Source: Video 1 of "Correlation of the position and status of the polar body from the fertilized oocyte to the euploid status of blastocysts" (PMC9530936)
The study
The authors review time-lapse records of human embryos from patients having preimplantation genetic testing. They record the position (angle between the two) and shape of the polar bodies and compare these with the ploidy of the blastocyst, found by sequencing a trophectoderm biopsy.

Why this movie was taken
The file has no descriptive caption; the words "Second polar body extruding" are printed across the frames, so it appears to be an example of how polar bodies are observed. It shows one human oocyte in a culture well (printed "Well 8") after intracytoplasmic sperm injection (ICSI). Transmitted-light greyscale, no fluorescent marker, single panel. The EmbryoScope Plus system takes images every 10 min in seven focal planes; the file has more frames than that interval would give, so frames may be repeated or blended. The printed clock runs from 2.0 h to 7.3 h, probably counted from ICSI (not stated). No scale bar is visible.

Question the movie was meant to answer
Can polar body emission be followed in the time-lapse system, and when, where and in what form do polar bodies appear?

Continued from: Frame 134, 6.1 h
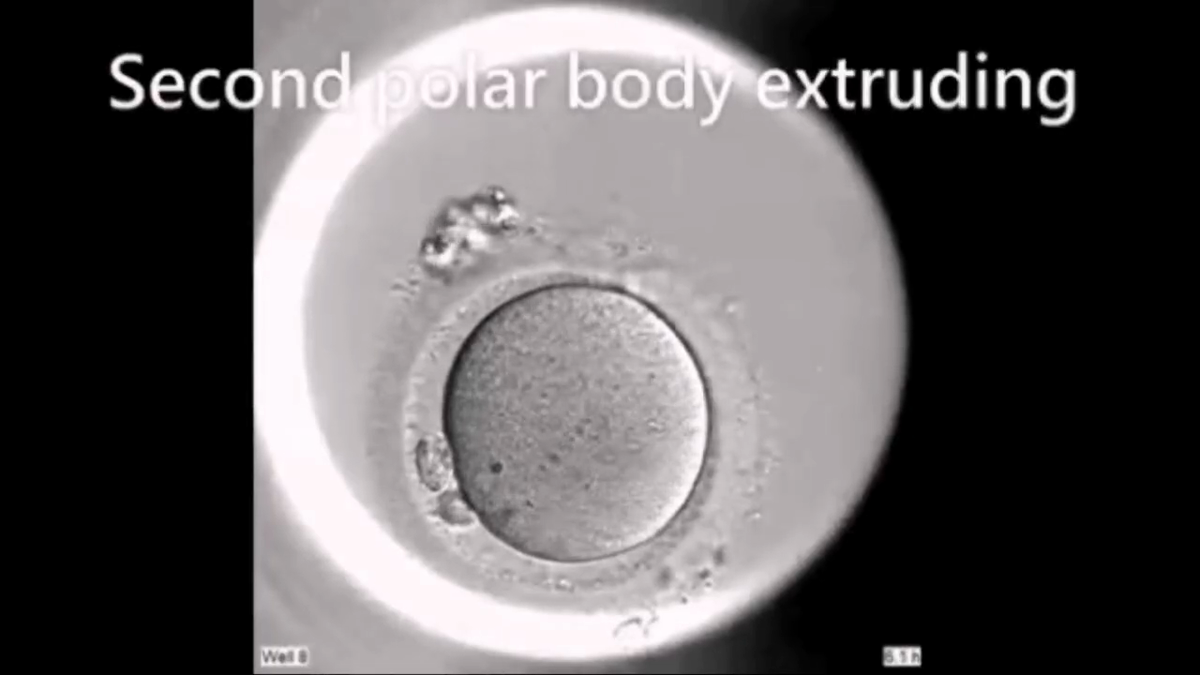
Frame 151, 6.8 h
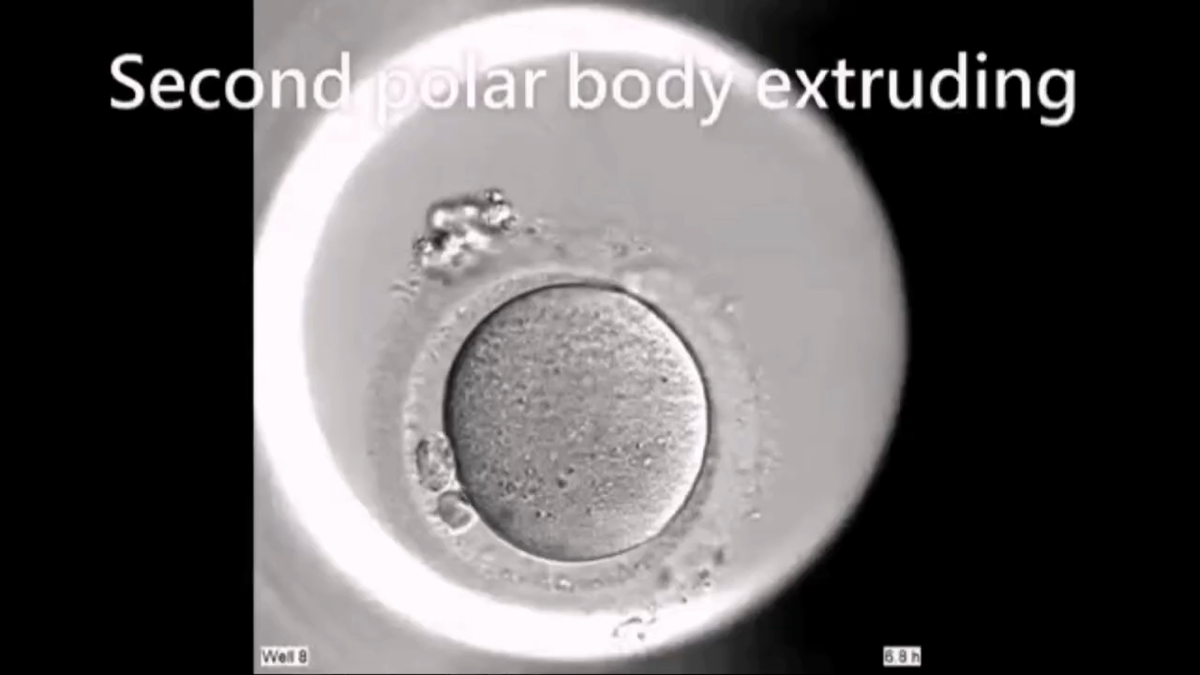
The second polar body keeps its place beside the first and by 6.8 h looks like a rounded small cell with a clear edge of its own. It stays compact from about 6.3 h, so the irregular forms before were a passing deformation. A closed neck and recovered cortical tension would fit this shape. Abscission is now more plausible but still unproven, because its base lies against the egg.

The egg's cytoplasm goes on moving in the direction from the first polar body toward the second. The central inclusion covers about another 9% of the egg's diameter, if it is the same one either side of 6.5 h. Small inclusions in the half away from the polar bodies follow until about 6.6 h, while the dark patch under the cortex hardly moves. The inclusion facing the first polar body fades at about 6.5 h as another comes into view slightly deeper. By 6.8 h small inclusions are crisp and numerous on the polar-body side. Focus explains part of this, because debris outside sharpens too, but the flow could also have carried organelles there. From other work, human eggs reorganize their cytoplasm before pronuclei show. No pronucleus is visible here.

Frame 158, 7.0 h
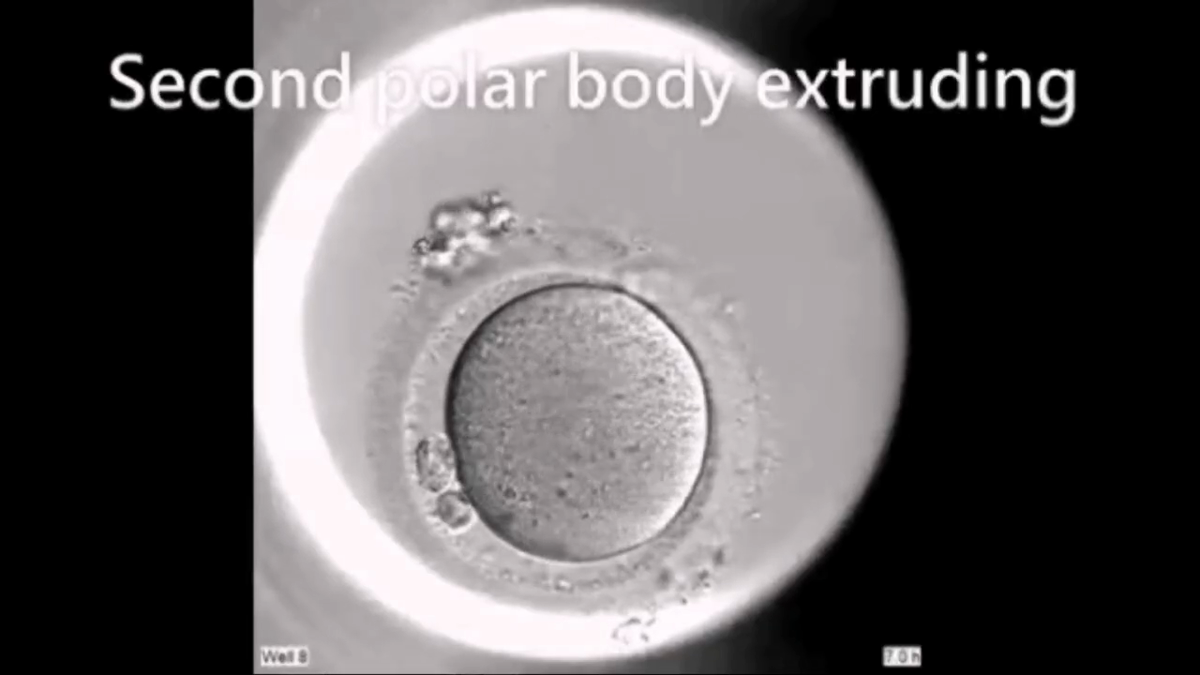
The oocyte and its two polar bodies keep their form between 6.8 and 7.0 h, so the egg appears to be in the stretch between second polar body emission and visible pronuclei. The second polar body keeps its compact outline and its place beside the first. It looks a little more granular at 7.0 h, too slight a change to call fragmentation. It has now stayed compact for well over half an hour, as expected of a small cell that has sealed off, though its contact with the egg still hides any bridge.

The cytoplasm is not at rest. The dark inclusion that was once central moves a further 4% of the egg's diameter in the same direction as before, and one nearer the second polar body moves about half as far, while inclusions in the half away from the polar bodies are now still. The flow has therefore become confined to the polar-body side. The central cytoplasm looks smoother, probably because its inclusions have moved away, but it has no rim or nucleolus-like bodies, so I would not call it a pronucleus. From other work, nuclear envelopes may already be assembling around both chromosome sets, unseen here.

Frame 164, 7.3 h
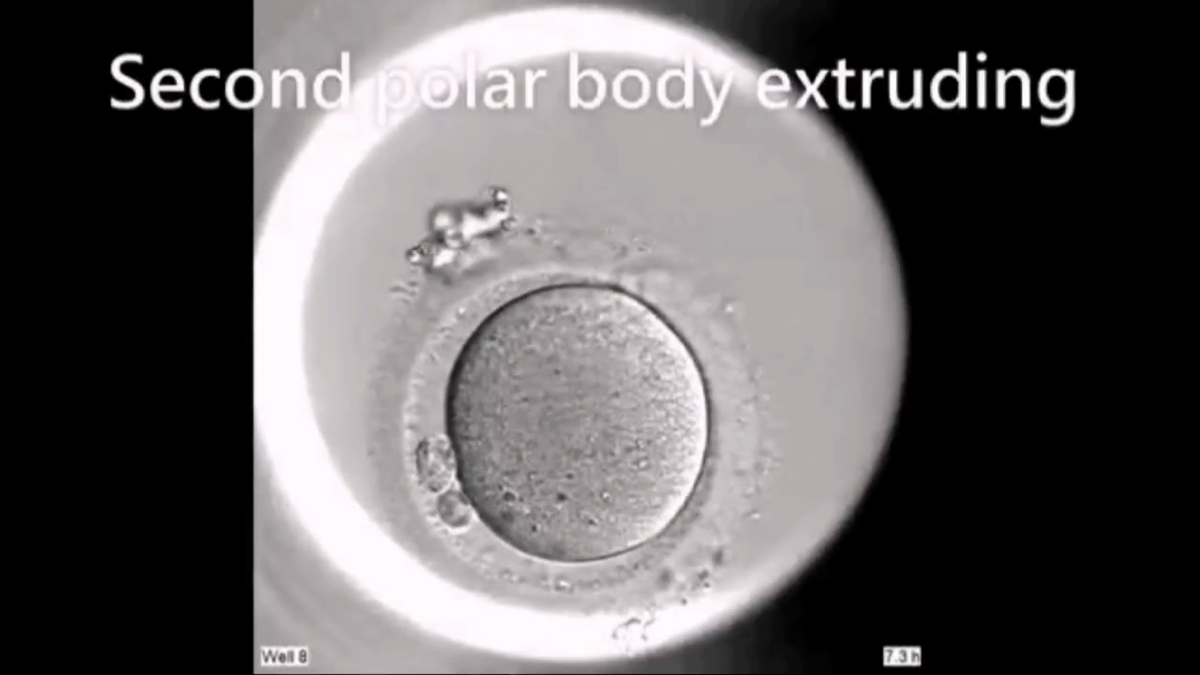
The egg ends the movie still between second polar body emission and visible pronuclei. Both polar bodies keep their places side by side, and the second remains a compact small cell with a smooth edge, about four hours after its bulge stood out at 3.3 h. That persistence fits completed meiosis II, although its contact with the egg still hides whether the neck has sealed.

Inside the egg the flow has nearly stopped: the tracked inclusions move only 1-2% of the egg's diameter. Grain and dark inclusions sharpen near the end, and debris outside the zona changes with them, so a focus change explains the sharpening. Even so, the central cytoplasm stays smoother than the grainy zone around it, most clearly toward the polar-body side. Organelles may have been carried out of the centre, or a structure out of focus may be keeping them away.

No pronuclear rim or nucleolus-like bodies are visible. That is not late: in human embryos later found euploid, both pronuclei were visible at a median of 8.3 h after injection, with most between 6.4 and 10.2 h [PMC11540439]. Nuclear envelopes are probably assembling by now, but this movie cannot confirm that, or normal fertilization.

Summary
A human egg waits in metaphase II until the sperm activates it. From other work, sperm PLCζ triggers calcium oscillations, APC/C activity and anaphase II. An off-centre actomyosin ring then expels one chromatid set in a tiny cell while the egg keeps nearly all its cytoplasm. Only the surface steps and the movement of inclusions are visible here.

From 2.0 to 2.7 h the cortex was smooth, with only the presumed first polar body in the perivitelline space. By about 2.8-3.0 h the egg's edge beside that body was slightly flattened. A low bulge appeared there at 3.2 h and grew into a rounded lobe until about 3.7 h, while an inclusion moved away from this cortex. The lobe looked wedge-shaped at 4.3 h, broad and uneven at 5.1 h, lumpy at 5.8 h, smoother at 6.1 h and compact from about 6.3 h. From about 5.5 h the cytoplasm moved again, slowing by 7.3 h. Abscission was not resolved, and no pronucleus was visible by the end.

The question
The movie answers the question clearly for this egg's second polar body. Emission can be followed: the body is absent at 2.0 h, a slight cortical change precedes it at about 2.8-3.0 h, and the bulge appears by 3.2-3.3 h. This is close to the 3.5 h median for human embryos later found euploid [PMC11540439], if the clock counts from injection. The new body emerges next to the first, roughly 20° away around the egg in this projection, and both remain there at 7.3 h. The second changes from lobe to wedge to uneven body to compact, rounded body (3.7, 4.3, 5.1-5.8 and 6.3-7.3 h).

The answer is partial in other respects: the first polar body was already present, so its emission is not shown. Separation of the second is unproven, the true three-dimensional angle is unknown, and one egg says nothing about ploidy.

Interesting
First, the cortex flattened beside the first polar body shortly before the bulge appeared, and between 2.7 and 3.7 h the largest inclusion moved about an eighth of the egg's diameter away from this side, stopping when the lobe stopped growing. In mouse eggs the anaphase II furrow reverses cytoplasmic streaming in this direction [PMC8448345]. Confidence that this is the same process is moderate, because one inclusion in one plane could also be carried by rotation. Faster multi-plane imaging with spindle and myosin markers, in mouse eggs or donated human eggs, would test it.

Second, the second polar body changed shape repeatedly for about two hours after its growth stopped. The first polar body beside it barely changed, so real deformation is more likely than focus. Amoeba-like movement is common in human second polar bodies [PMC11989818]. Three-dimensional membrane and actin imaging would show how it arises and whether a bridge persists.

Third, between about 5.1 and 7.3 h the once-central inclusion travelled about a quarter of the egg's diameter, in the direction from the first polar body toward the second, if it is the same one throughout. Other inclusions followed by smaller amounts, the cortex nearby hardly moved, and the centre ended with fewer sharp granules. Internal flow before pronuclei form or a slow roll of the egg could explain it; I am fairly sure of the movement but not of its cause. Tracking inclusions in three dimensions, with and without actin or microtubule inhibition, would distinguish them.

